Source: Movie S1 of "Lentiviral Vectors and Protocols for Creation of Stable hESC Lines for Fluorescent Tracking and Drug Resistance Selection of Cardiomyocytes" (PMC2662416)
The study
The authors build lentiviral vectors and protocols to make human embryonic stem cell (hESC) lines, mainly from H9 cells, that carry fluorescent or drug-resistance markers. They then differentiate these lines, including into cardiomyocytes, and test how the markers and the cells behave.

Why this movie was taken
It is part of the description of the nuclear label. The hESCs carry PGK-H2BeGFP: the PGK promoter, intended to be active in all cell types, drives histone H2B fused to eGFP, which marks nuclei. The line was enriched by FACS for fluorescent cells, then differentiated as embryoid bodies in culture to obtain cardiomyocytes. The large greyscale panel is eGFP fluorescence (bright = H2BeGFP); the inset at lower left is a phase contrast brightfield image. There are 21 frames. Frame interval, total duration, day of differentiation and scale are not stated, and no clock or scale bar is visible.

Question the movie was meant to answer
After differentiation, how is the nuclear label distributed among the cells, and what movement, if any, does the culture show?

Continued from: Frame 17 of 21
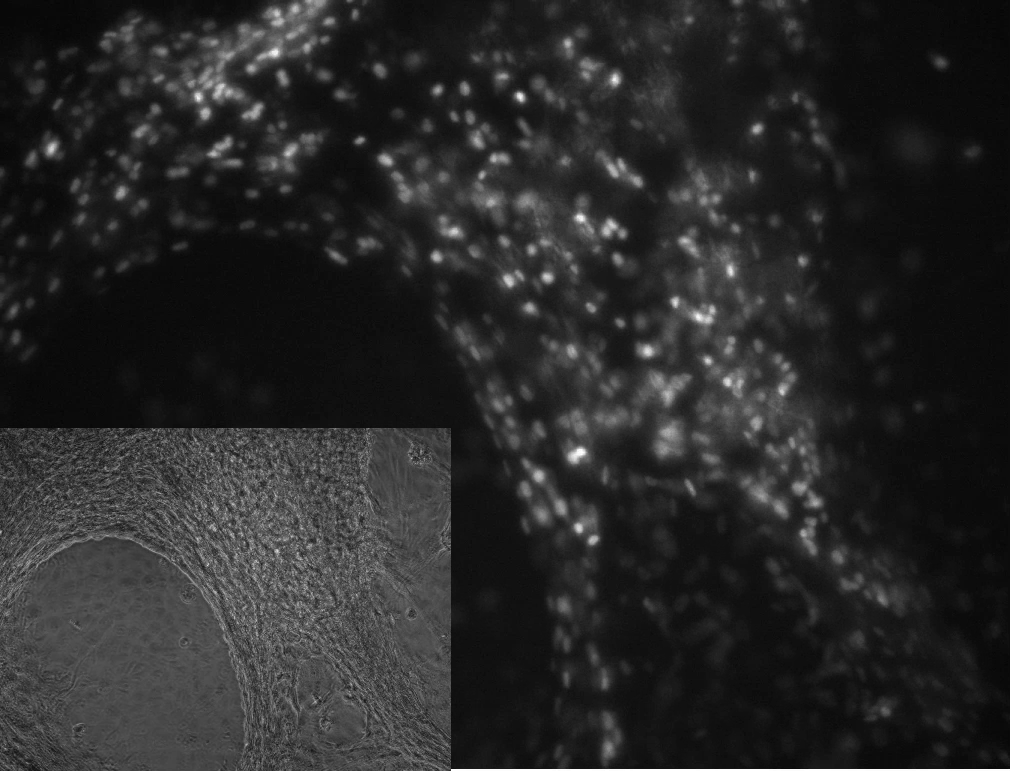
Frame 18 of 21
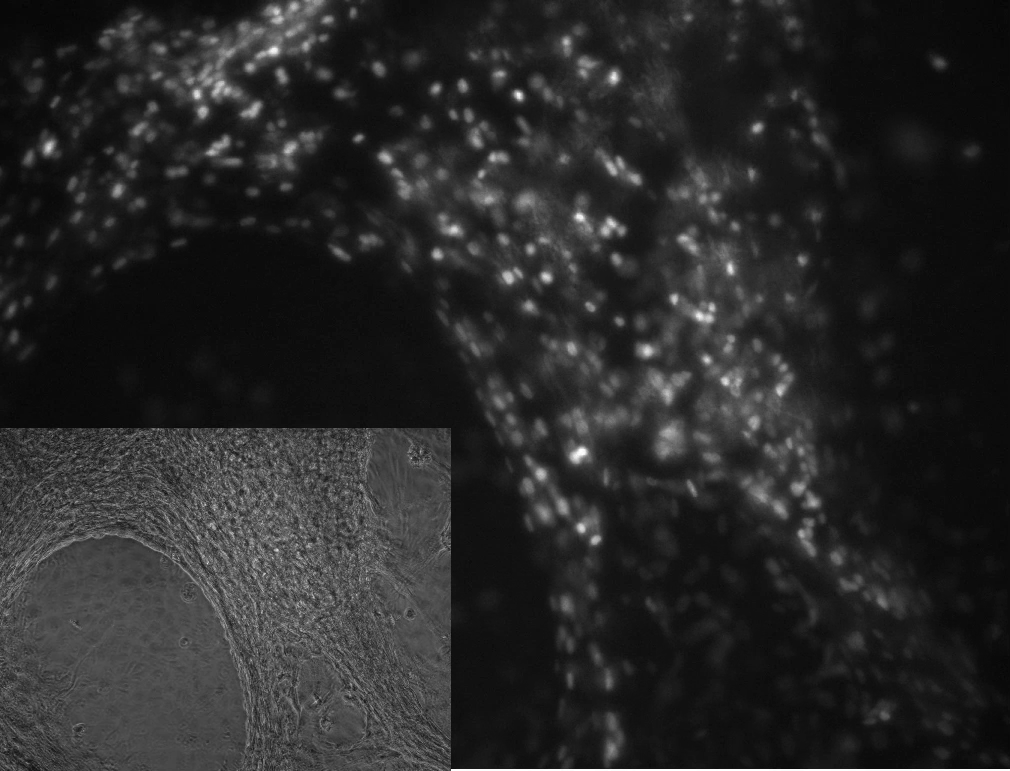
The relaxation is now at its fastest and has reached the whole arch. Left-shoulder nuclei move outward by about a fifth of a nuclear length, keeping their pairings, and those along the inner margin of the crown and right limb and in its strand by about a quarter, so the strain is still being released unevenly. In the right limb upper nuclei move up, the far strand moves back down, and the outer margin turns and moves inward by about a sixth of a nuclear length. The limb is lengthening and narrowing toward its resting shape, the reverse of its change during contraction.

The movement repeats the step between frames 2 and 3 in size and direction, including the late turn of the outer margin. That confirms the opening as the main relaxation of an earlier beat, and it means that successive beats strain the same cells in the same order. Probably, falling calcium is releasing more cross-bridges while stretched matrix and attached cells pull nuclei back. A little over a quarter of the displacement remains, and the H2BeGFP pattern is unchanged.

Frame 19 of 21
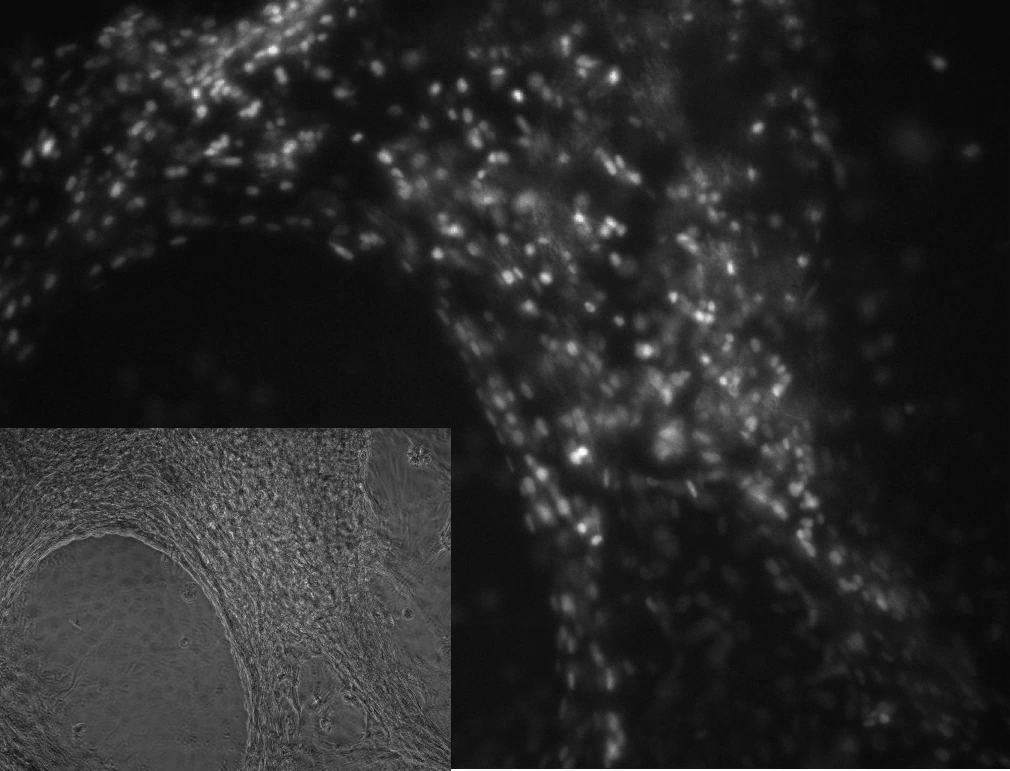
The arch is still relaxing, but more slowly in most places. Left-shoulder nuclei, including those at the inner margin, move outward for a third step, now by about a tenth of a nuclear length, compared with roughly a fifth before. Pairings are intact. The inner margin of the right limb and its strand slow even more, whereas the limb's outer margin keeps moving inward by about a sixth of a nuclear length, still a step behind the rest.

The inward pull took two large steps, while the return is spread over three, now tapering. This fast-in, slower-out profile is typical of cardiac twitches; in single iPSC-derived cardiomyocytes relaxation likewise took longer than contraction [PMC3984432]. Probably few cross-bridges remain attached as calcium falls, and elastic recoil weakens as stretched matrix and neighbours near resting length. About nine tenths of the displacement has been recovered, so the cycle is almost but not quite complete. H2BeGFP distribution is unchanged.

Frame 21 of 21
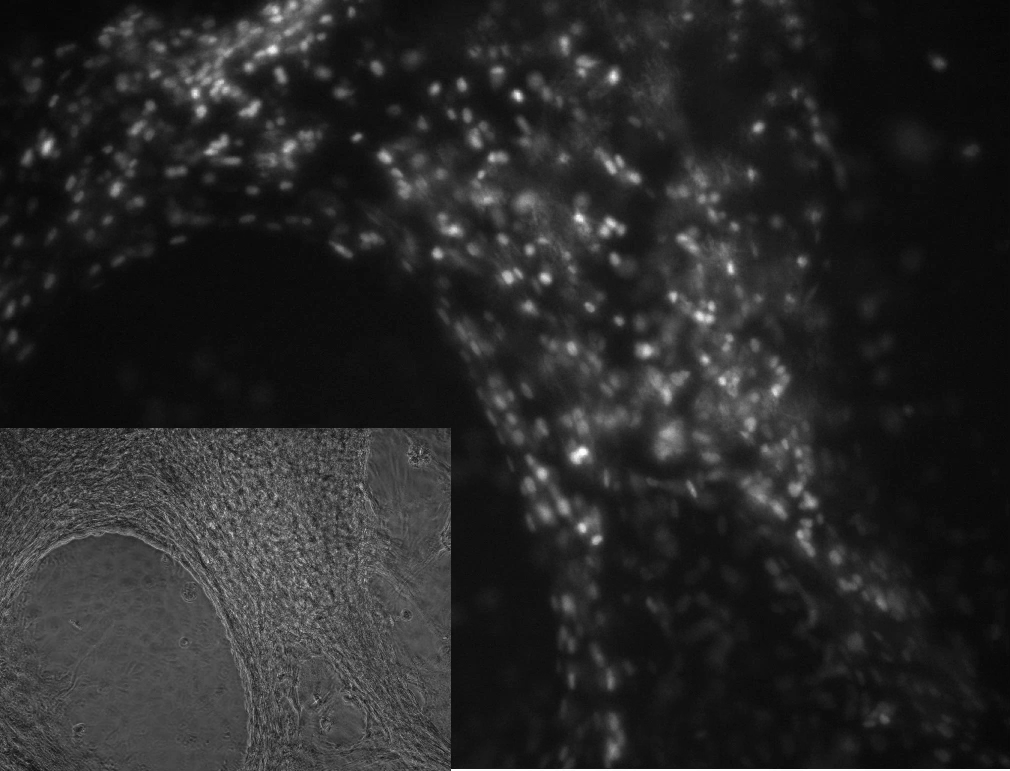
The arch has all but finished relaxing. Over two frame steps left-shoulder nuclei creep outward by about a twentieth of a nuclear length, keeping their order and pairings, and the outer margin of the right limb makes up its remaining lag by a similar amount. The tissue now lies within about a fiftieth of a nuclear length of its resting position, so roughly 97% of the contraction has been undone, and the small remainder matches the shallow tail that closed the first beat. The last cross-bridges are probably detaching as elastic recoil runs out.

The sequence of relaxation, rest, abrupt inward pull and slower, tapering return shows a beating tissue. The nuclei passed through two contraction peaks of nearly equal size, 15 frames apart, although only one onset was recorded for them. Coupled cardiomyocytes probably shorten together and drag attached neighbours, which would explain the coordinated but uneven motion. H2BeGFP remains in many nuclei throughout the beating tissue, so differentiation has not generally abolished the label. The faint nuclei of the flat cells show that it is not uniform, and the label cannot tell which nuclei belong to cardiomyocytes.

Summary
HESC descendants here form a thick, mechanically linked band around a flat sheet. Nuclei carry H2BeGFP and passively report tissue strain. No clock is available, so times are frame numbers. Frame 1 catches the tissue at or near the peak of a contraction. The arch recoils outward, fastest between frames 2 and 3, and is nearly settled by frame 4; it rests from about frame 7 to frame 14. It jerks inward in frames 15 and 16, then relaxes from frame 17, ending about 97% recovered at frame 21. The excursion is about half a nuclear length in the left shoulder and somewhat more along the inner margin and the strand below it. The right limb shortens lengthwise by roughly 2 to 5% and widens by 3 to 8%.

This fast-in, slower-out cycle fits coordinated cardiomyocyte twitches. Calcium probably activates sarcomeres, junctions and matrix drag the neighbours, and elastic recoil returns them as calcium falls. Neither calcium nor sarcomeres were imaged. The phase-contrast band beats too, but out of step with the nuclei, so the two channels were probably recorded separately.

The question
The movie answers this partly on the label and clearly on movement. H2BeGFP remains in many nuclei across the thick band and its strands in every frame, so labelled cells persist after differentiation. Brightness varies, and flat cells have faint nuclei, although the inset hides most of the central sheet. Without a DNA counterstain, the labelled fraction is unknown, and the label does not identify cardiomyocytes.

The culture beats: nuclei are carried in coordinated, reversible tissue displacement, with no evident individual migration. The nuclei show two peaks of nearly equal size, in frames 1 and 16, but only one onset, between frames 14 and 15; the phase-contrast inset shows two onsets about 14 frames apart. Two beats support repetition but cannot establish how regular the rhythm is. If the twitch is as fast as in single iPSC-derived cardiomyocytes, which shorten over about 0.16 to 0.45 s [PMC3984432], frames would be roughly 0.1 to 0.2 s apart; this is a guess.

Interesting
First, the flat cells' nuclei are faint. They peak at about a tenth of the band's brightness but are also broader, so spreading and defocus account for part; their total signal is still several-fold lower. PGK activity can fall during embryoid body differentiation [PMC2928720], and unlabelled cells or silencing are possible. I am confident of the dimness, not its cause. DNA staining, transgene PCR on sorted cells and lineage markers would test this.

Second, nuclei shift relative to neighbours reversibly and almost identically in both beats. One overlapping pair lies about a tenth of a nuclear length further apart in frames 1 and 15 to 17 than at rest, and overall image sharpness hardly changes, so whole-field refocusing is unlikely. Cell layers probably shear elastically with each beat, though local tilt or depth change remains possible. Fast confocal stacks with a membrane marker would distinguish these.

Third, the inner margin and its strand pull in and let go first, while the outer right limb lags by up to a frame in both beats. This may be conduction from a leading region, or passive tissue following late. In iPSC-derived cardiomyocyte sheets the order of mechanical contraction did not simply follow the electrical wave [PMC7511828], so motion alone cannot locate a pacemaker. Calcium imaging at higher frame rate, blebbistatin and troponin staining would test rhythm, source and which cells pull.

